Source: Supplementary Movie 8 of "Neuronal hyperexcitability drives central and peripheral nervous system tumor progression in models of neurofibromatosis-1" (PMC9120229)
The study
The authors compare central and peripheral neurons from mice carrying different germline Nf1 mutations. They record the neurons' electrical and calcium activity, with and without drugs, and ask how this relates to nervous system tumours. The Nf1 protein, neurofibromin, is a negative regulator of RAS.

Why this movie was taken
It is the "before" recording of a before/after pair testing IN-1, a pan-RAS inhibitor (1 µM); no IN-1 has been added here. The cells are primary retinal ganglion cell neurons from postnatal day 4-10 Nf1+/neo mice (one Nf1 copy inactivated by a neomycin cassette), microglia-depleted and cultured for 10 days. They are loaded with the calcium dye Fluo-8 (shown in grey, brighter when calcium rises). Single panel, wide-field imaging, ×10 objective. The methods give 15 Hz and a field of about 1 × 1 mm; there is no clock or scale bar, and the playback speed and any cropping of this file are not stated.

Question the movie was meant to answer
What calcium activity do these neurons show before the RAS inhibitor is added, as the baseline for the recording after it?

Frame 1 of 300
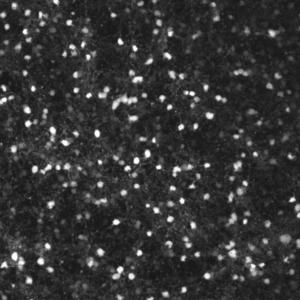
Retinal ganglion cells, the retina's output neurons whose axons form the optic nerve, have been growing here for ten days without microglia, long enough to rebuild a network of neurites. When such a neuron fires, voltage-gated calcium channels open and calcium floods the soma, raising Fluo-8 fluorescence within tens of milliseconds; pumps and exchangers then clear it over a second or so, so each transient stands in for a spike or burst. These cells carry one inactivated Nf1 copy. Neurofibromin normally speeds RAS's GTP hydrolysis, so reduced function could leave RAS more active and, probably through channel regulation, alter excitability. With no IN-1 present, this recording sets the baseline against which RAS dependence will be judged.

The culture is dense: a few hundred compact somata lie singly or in short chains and clumps, over a faint mesh that is probably neurites and out-of-focus cells. Somata differ widely in Fluo-8 signal, from very bright to barely above the mesh. That spread could mean that some neurons are caught mid-transient, but uneven dye loading, resting calcium, focus or dying calcium-loaded cells would look the same. One frame cannot tell them apart; only cells that brighten and fade in later frames can be called active.

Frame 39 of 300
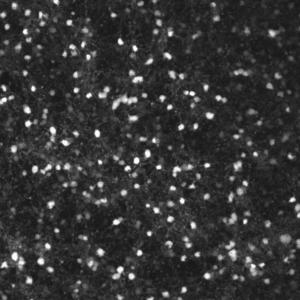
A core ensemble of neurons has fired almost together. From about frame 26, some 25 dim somata spread over much of the culture brighten. Most reach half their rise within about four frames of one another and peak near frame 36, roughly doubling their Fluo-8 signal. At 15 Hz, if every frame is kept, the full rise takes about 0.7 seconds. That fits calcium entering through voltage-gated channels during a spike burst, and the shared timing implies coupling, probably synaptic. Astrocyte calcium waves travel at about 9 to 23 µm per second (PMC5640625), far too slowly to link these cells. A few outlying somata join five or six frames later.

The culture was not silent beforehand. About ten somata, mostly outlying ones, were already fading from the first frame, so they had probably just fired. About ten other dim somata started raised and lost signal as the burst began. Perhaps the ensemble inhibits them, but one coincidence cannot show that. The brightest somata barely changed, so high resting calcium, heavy dye loading or poor health explains them better than a transient.

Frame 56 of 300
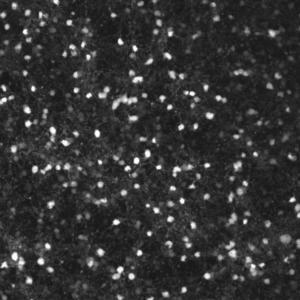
The core ensemble clears its calcium while a second, outlying group fires. In the core cells Fluo-8 falls to half by about frame 44 and is close to baseline now; the fall has a time constant of about 7 frames, or half a second if every frame was kept at 15 Hz. Voltage-gated channels have probably closed, leaving plasma-membrane pumps, sodium-calcium exchange and the endoplasmic reticulum to remove calcium, with the dye itself slowing the decay.

Meanwhile about ten somata on the far sides of the culture from the densest cluster of core cells rise together between frames 46 and 51 and peak near frames 53 to 55. Three of them also joined the first burst, so they have fired twice; the rest were silent then. The core cells do not rise with them. The network therefore contains at least two groups that can fire separately, perhaps through denser local connections. The outlying cells may have been driven late by the core burst or by their own pacemaker. The steady bright somata rule out a lamp change, and recovery shows that the core responders were not dying.

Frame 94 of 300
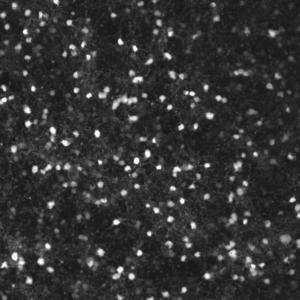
The core ensemble has fired again and is on the point of firing a third time. Its somata were back near baseline by about frame 60. At frame 73 almost all of them, about 25 cells, rise together, peak near frame 82 with almost the same fractional gain as before, and fall to half by frame 88. So nearly the whole ensemble was recruited again, including cells well away from its densest cluster. Three outlying somata follow weakly, about eight frames later; the other outlying cells do not follow with a full transient, which keeps the two groups distinct.

The onset follows the first by about 47 frames, 3.1 seconds if every frame was kept at 15 Hz. Now, at frame 94, the core cells still hold about a quarter of the calcium signal from this burst, and the fall has just turned into a rise. They are therefore being re-excited before clearance is complete. That argues against any long, obligatory refractory period after a burst. The persistently bright somata stay steady, so neither lamp nor focus explains the changes.

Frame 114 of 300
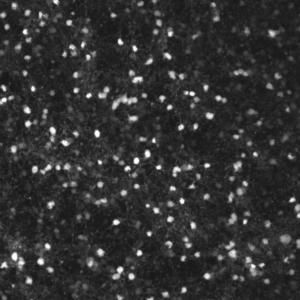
The core ensemble fires a third, shorter burst on top of the second. The same roughly 25 somata rise from frame 94, peak at frame 99 and fall to half by frame 103. The onset comes only 21 frames after the last, 1.4 seconds if every frame was kept at 15 Hz, so the two form a pair. The transient is about half as wide as the others and adds less Fluo-8 signal. The neurons probably fired fewer spikes, perhaps because calcium-activated potassium current or partly depleted transmitter cut the burst short. Incomplete recovery thus seems to weaken a burst without preventing it.

As the core cells clear, a different group switches on. About ten dim somata, mostly far from the densest core cluster, rise between frames 104 and 110 and remain raised now, 30 to 50 per cent above their resting signal. They are the cells that were raised at the start and faded when the first burst began. They have again been active while the core is quiet. Release from inhibition by the core ensemble could explain this, but so could a slow rhythm of their own.

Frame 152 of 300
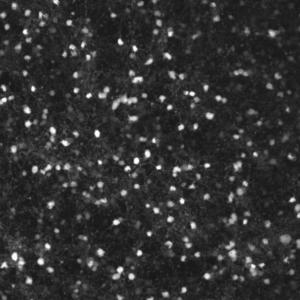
The network has fired its fourth shared burst, the widest so far. The core cells stay near baseline from about frame 120 to 136. From frame 137 about 34 somata rise, including the whole core ensemble and most of the outlying group, and nearly all pass half their rise between frames 136 and 141. That is about a third of a second if every frame was kept at 15 Hz. The outlying cells, which had fired late or separately, now rise with the core. Coupling between the groups therefore varies from burst to burst, as expected if recruitment depends on how much synaptic input cells receive near threshold. Fluo-8 peaks around frames 145 to 148 and has begun to fall by now.

The onset follows the third by about 43 frames, 2.9 seconds. The ten or so cells that were active in the pause had been fading slowly since about frame 120; they drop fastest at the onset of this burst and are near baseline by frame 145. A second such coincidence makes inhibition by the bursting cells more plausible, but does not prove it. The persistently bright somata stay steady.

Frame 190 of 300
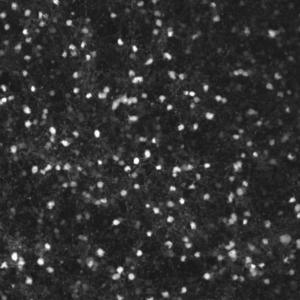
The neurons clear the fourth burst, rest, and have just begun a fifth. Core and outlying somata fade together, falling to half near frame 155, with a time constant of about 7 frames, half a second if every frame was kept at 15 Hz. They are close to baseline by about frame 171. The time course matches the fall after the first burst, so pumps and exchangers seem to be restoring low calcium each time, with no build-up between events.

The group that became active after the third burst stays quiet through this pause. A pause in the core is therefore not enough to switch those cells on, so simple release from inhibition cannot be the whole explanation. At frame 188 the core ensemble and much of the outlying group start to rise, and by now many somata are near half their final height. The gap since the fourth onset is about 51 frames, 3.4 seconds. The long pause before this burst was therefore a normal interval, not a sign of slowing. The persistently bright somata remain steady.

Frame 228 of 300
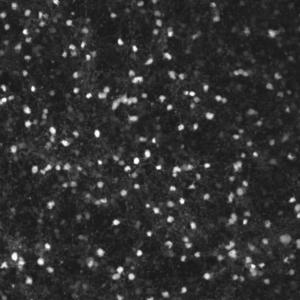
The network completes a fifth burst, as wide as the fourth, and has cleared it. About 35 somata take part, the core ensemble and the outlying group together. They reach half height around frames 190 to 193, stay near their peak from about frame 196 to 202, and fall to half by frame 207. Core cells are near baseline from about frame 215. The transient is therefore a short plateau, roughly 16 frames wide at half height, about 1.1 seconds if every frame was kept at 15 Hz, which fits a train of spikes better than a single one.

As the core clears, the group that was active after the third burst returns. Its ten or so dim somata rise sharply around frames 211 to 214, peak near frame 219 and are still clearly raised now. They have again taken the quiet phase, though they did not do so after the fourth burst. Mutual inhibition between two sets of neurons, one of them perhaps amacrine cells left in the preparation, is one possible reading; the cell types are not marked. The persistently bright somata stay steady.

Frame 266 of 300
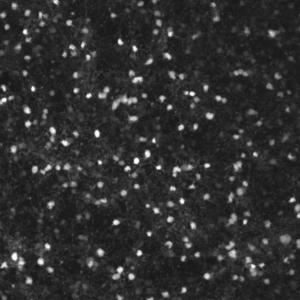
The network has fired a sixth shared burst and recovered from it. About 35 somata join again. The core ensemble starts at about frame 239, passes half height near 241, peaks near 248 and falls to half by 257; it is close to baseline now. Several outlying cells reach half height only around frames 244 to 248, up to seven frames after most core cells. The outlying group thus follows with a variable delay, which suits a weakly coupled set that needs input to build up before it fires.

The ten or so counter-phase somata fade through frames 228 to 240, drop quickly as the burst develops and reach rest near frame 250. They rise again around frames 254 to 257, while the core is clearing, and are still raised now. Their alternation with the ensemble has now been seen at several bursts.

The sixth onset follows the fifth by about 51 frames, 3.4 seconds if every frame was kept at 15 Hz. Apart from the close pair formed by the second and third bursts, core onsets have come 43 to 51 frames apart. For the comparison with IN-1, burst interval, participation and transient size are the useful measures.

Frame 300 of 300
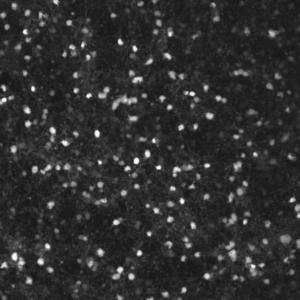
The network has started a seventh shared burst as the recording ends. The core cells stay near baseline until about frame 295. Then about 31 somata rise together, the core ensemble and part of the outlying group, and by frame 300 the core cells are already about 65 per cent above rest. Nearly all pass half of this rise within about two frames, which again favours fast synaptic recruitment. Four outlying somata have not yet risen; they were late in the sixth burst too, so they may follow after the movie ends. Peak and clearance are cut off.

The counter-phase somata dip around frames 276 to 283 with no visible burst in the core, recover, and start to fall again as this burst begins. The dip shows that something other than the core burst can silence them.

The onset follows the sixth by about 57 frames, 3.8 seconds if every frame was kept at 15 Hz, the longest gap so far. The baseline for IN-1 is therefore repeated bursts in a largely fixed ensemble, with one close pair among otherwise similar intervals. This movie alone cannot show whether RAS or reduced neurofibromin causes them.

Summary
These cultured retinal neurons form a network that fires in brief, shared bursts. Spikes probably open voltage-gated calcium channels, and pumps, exchangers and internal stores then clear the calcium. A core ensemble of about 25 dim somata fires seven times, with onsets near frames 26, 73, 94, 137, 188, 239 and 296. Gaps are 47, 21, 43, 51, 51 and 57 frames, or 1.4 to 3.8 seconds if every frame was kept at 15 Hz, making the record about 20 seconds. The third burst closely follows the second and is half as wide; the other completed ones last about a second at half height. Nearly the same core cells join every time. An outlying group of about ten somata joins some bursts, lags others and once, near frame 49, fires without the core. About ten further dim somata are active mainly while the core is quiet. The brightest somata show no transients; they only lose about 15 per cent of their signal slowly, probably by bleaching or dye loss.

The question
Before IN-1, these Nf1+/neo neurons show spontaneous, synchronous calcium transients in some 45 of roughly 350 visible somata. The core cells nearly double their Fluo-8 signal in most bursts, and calcium does not build up between them, although the third burst begins before the second has cleared. The intervals are similar apart from the close pair, so the rhythm is loose. Seven onsets are few, the last is cut off, the frame interval is uncertain, and wide-field haze may hide single spikes. This movie cannot show whether RAS drives the activity. In the study's companion movies, most of these cells still burst together after IN-1, about 37 to 47 frames apart, and a wild-type culture also shows shared transients, so bursting itself need not depend on the mutation or on RAS; one movie each cannot compare amounts. In another Nf1+/neo culture, regular shared bursts are absent after tetrodotoxin, which supports sodium-channel spikes as their source.

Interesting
First, the core is a fixed ensemble with a recurring order: some of the same somata lead several bursts and some of the same ones trail. When four bursts are averaged, fine branches around some core somata brighten too, as expected for neurites. I am confident of the repeat, less so of its cause; pacemaker cells or stronger wiring could each explain it. Silencing the early cells would test this.

Second, the counter-phase cells fade as the first, fourth, sixth and seventh bursts begin, and rise as the third, fifth and sixth clear. Inhibition by the core, perhaps through leftover amacrine cells, is a guess; these cells also stay quiet after some bursts and once dip with no burst. Blocking GABA and glycine receptors and staining cell types would test it.

Third, core cells across much of the field fire within about a third of a second, roughly ten times faster than glutamatergic retinal waves, which spread at 150 to 200 µm per second and are separated by about 60 seconds of silence (PMC4861735), if the field is 1 mm. Isolated ganglion cells form few synapses without astrocytes (PMC5663462), so remaining glia or amacrine cells may support this network. Synaptic and gap-junction blockers would test that.

